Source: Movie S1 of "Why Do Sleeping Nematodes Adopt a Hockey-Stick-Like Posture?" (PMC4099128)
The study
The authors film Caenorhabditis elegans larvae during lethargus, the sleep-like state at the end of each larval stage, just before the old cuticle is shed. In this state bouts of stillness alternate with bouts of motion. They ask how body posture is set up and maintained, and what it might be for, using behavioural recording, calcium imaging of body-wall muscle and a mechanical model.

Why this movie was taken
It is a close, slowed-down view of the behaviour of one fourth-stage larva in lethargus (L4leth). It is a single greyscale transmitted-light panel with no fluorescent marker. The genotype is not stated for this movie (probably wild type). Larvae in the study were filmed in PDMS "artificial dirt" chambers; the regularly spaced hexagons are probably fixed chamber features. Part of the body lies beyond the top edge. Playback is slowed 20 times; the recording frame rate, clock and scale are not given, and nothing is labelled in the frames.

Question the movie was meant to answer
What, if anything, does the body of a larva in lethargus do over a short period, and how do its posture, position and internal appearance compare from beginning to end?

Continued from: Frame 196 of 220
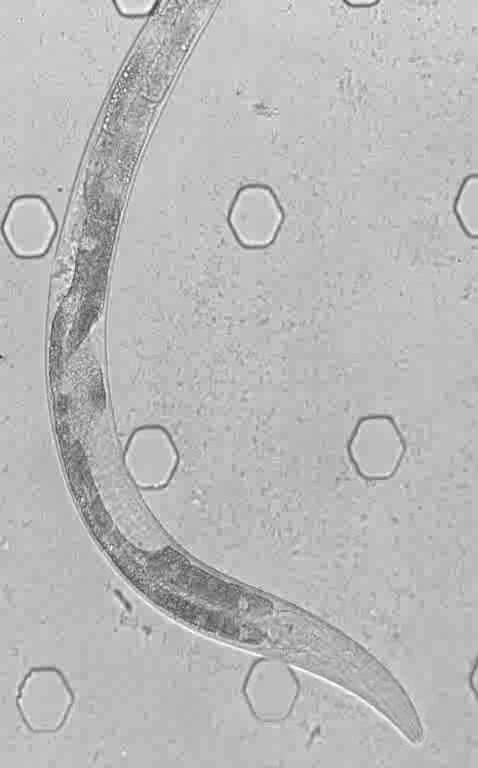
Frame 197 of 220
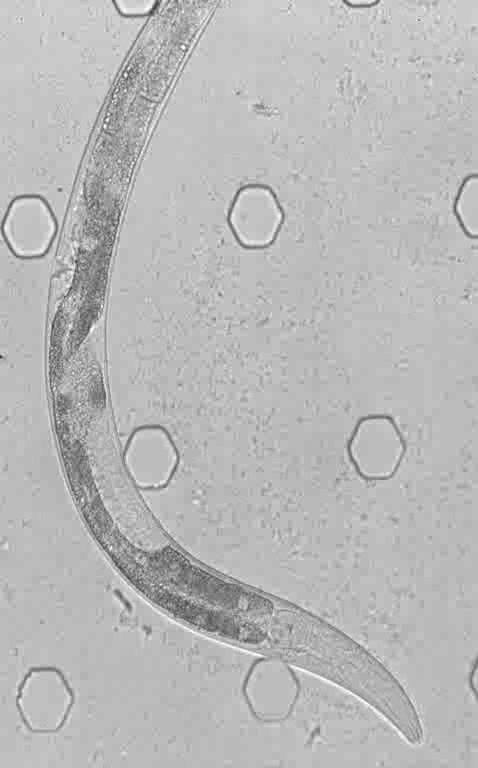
The larva shows barely any movement in this single-frame step. The head keeps its curve toward the main bend's convex side, with at most a tiny advance in the same direction, and the two lobes of the anterior gut keep their width and spacing. At the pace of the preceding roll and flexion, this cannot show that either has stopped.

The step does help with the anatomy. The lobed structure at mid-body stays fixed against the gut and now shows a dark cleft running inward from the cuticle, with pale tissue on both sides. In late L4, vulval cells are known to surround a lumen that meets the ventral cuticle, so a vulva seen near profile is the likeliest reading, which would make the convex side ventral there. The rounded body that lay at this level against the concave edge at the start was then probably the same organ, so this part of the trunk has made roughly a half turn. The cleft was already present, and the finer grain throughout the body is probably compression renewal, so I do not read it as the vulva opening or as gut granules moving. Twist along the trunk means this orientation need not hold at the head.

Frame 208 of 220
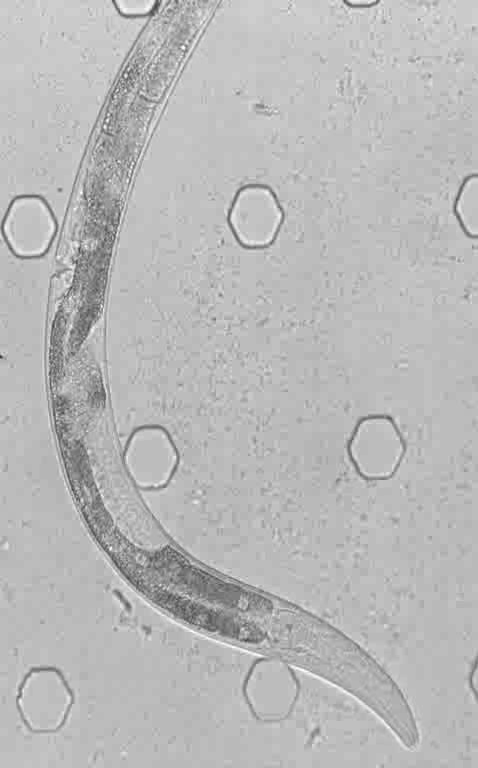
The larva is still flexing its head, and its roll is probably continuing more slowly. The tip moves in small, same-direction steps toward the main bend's convex side, so head and neck muscles probably keep an unequal tension. The main bend and its contact with the post hold, and the likely vulva stays level with its neighbouring post, so the animal is neither crawling nor slipping lengthwise.

The remaining rotation shows in small changes of organ profile. A pale, nucleus-like spot in the gut beside the rounded end of the presumed gonad arm, faint at first, sharpens into a ring with a darker centre by about frame 203. In the trunk beyond the vulva, boundaries along and across the gut or gonad become more distinct. The two anterior gut lobes barely change, so turning may be nearly finished there, or too slow to see over so short a real interval.

The vulval cleft meets a small step in the cuticle outline, which becomes sharper through the interval and strengthens the profile reading and a ventral convex side at that level.

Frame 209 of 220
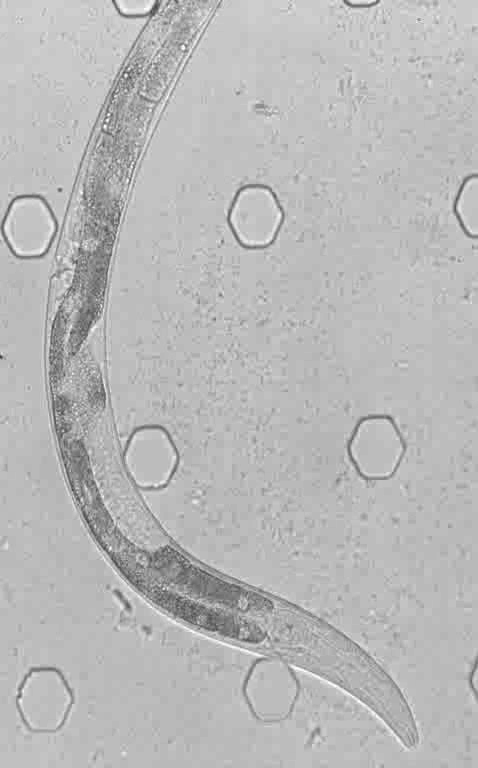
The larva shows barely any movement in this single-frame step: the head keeps its flexion and the main bend stays against its post. The rounded end of the presumed gonad arm, the adjoining gut boundary and the two anterior gut lobes also keep their positions relative to the cuticle, so neither further roll nor lengthwise sliding can be seen. At the recent slow pace this does not show that the muscles have stopped changing tension.

The pale spot beside the gonad arm persists as a rounded body with a darker centre. Intestinal nuclei are known to contain a large nucleolus, so a gut nucleus remains the likeliest reading. Finer grain appears in the gut and the empty background together, so it is compression renewal rather than granule movement. The cleft at the likely vulva and the step where it meets the cuticle survive this renewal of the image, so they are real structure and support the vulval reading.

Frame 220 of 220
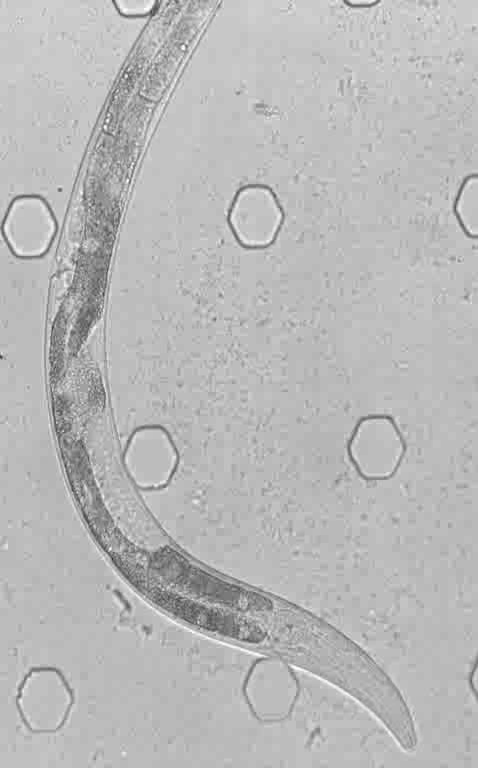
The larva ends the movie with its head still flexing very slowly and its roll close to a standstill. The tip advances slightly further toward the main bend's convex side, while the two anterior gut lobes, their nucleus-like spots, the rounded end of the presumed gonad arm and the vulval region hold their places against the cuticle. Head and neck muscles are therefore probably still unequally tensed, whereas the torque turning the trunk has probably faded or been balanced.

Across the whole movie, the larva kept its main bend and its position among the posts while its organs changed sides within it. The likely vulva passed from the concave to the convex edge at one level, which implies about a half turn there. This matches a flip, a 180° turn about the long axis known from sleeping larvae (PMC5384828), and it was made without crawling, probably by shifting tension among muscle strips. A still outline is not proof of quiescence. Flips have been proposed to loosen the old cuticle, but mutants that rarely flip shed it normally (PMC5384828), so this purpose is doubtful, and no cuticle separates here.

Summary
A *C. elegans* larva is a pressurised tube bent by four strips of body-wall muscle. In lethargus, sleep-promoting neurons intermittently quiet movement while new cuticle forms.

From the first frames this L4 larva slowly flexed its head toward the main bend's convex side, ever more slowly, stopping near frame 62; its trunk was nearly still. Organs inside the trunk began to creep sideways between about frames 40 and 55, and from about frame 67 the larva clearly rolled about its long axis inside an almost constant outline. Features crossed the bend in opposite directions, as near and far faces of a turning tube would. The pale tissue with a small rounded body at the concave edge of mid-body disappeared there, and pale tissue opened at the convex edge at the same level, resolving into a likely vulva. By frame 172 the presumed anterior gonad arm lay on the concave side, with gut along the convex wall, roughly the reverse of frame 1. The head unbent from about frame 66 to frame 137, then flexed again. Turning had nearly stopped by frame 220.

This is probably a flip, the 180° turn known from sleeping larvae, which depends on sublateral SIA motor neurons (PMC5384828). No muscle activity was measured here. In the study's calcium movie of another larva, muscle along the concave side brightened as a flip finished, so active muscle is likely.

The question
The larva turned in place, by roughly half a turn. Its hockey-stick-like bend and position among the posts persisted, apart from head flexion and a slow bowing of the trunk behind the bend toward the convex side, by about a third of a body width. Its internal appearance changed greatly: gut and gonad exchanged sides while keeping their levels along the body, so rotation fits better than crawling or squeezing.

The movie answers this clearly for the visible body. Compare frames 1 and 41 (nearly quiet trunk) with 172 and 220 (rearranged profiles); frames 81 to 147 show the transition. It leaves open the exact angle and real speed, what the unseen end did, and whether this posture helps turning.

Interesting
First, the vulval region seems to pass from concave to convex edge, so dorsal and ventral sides exchanged there. Confidence is moderate to high; the organ is out of view mid-turn. A vulval fluorescent marker and through-focus imaging would test it.

Second, the head reversed direction twice: as the roll gathered pace and again during it. This could mean that head-muscle activity is coordinated with the roll, or merely coincides with it. I am sure of the reversals, not the link. Calcium imaging of head and body-wall muscle across many flips would test it.

Third, tissue at the bend settled by about frame 170, while mid-body tissue kept turning for some 20 to 30 frames more, suggesting twist. Confidence is low, because different depths come into view at each level, and the anterior gut looked two-lobed both around frames 100 to 126 and after 184. Tracking labelled muscle or seam cells in three dimensions would measure rotation at each level. The purpose is also open: larvae that rarely flip still shed their cuticle normally (PMC5384828).

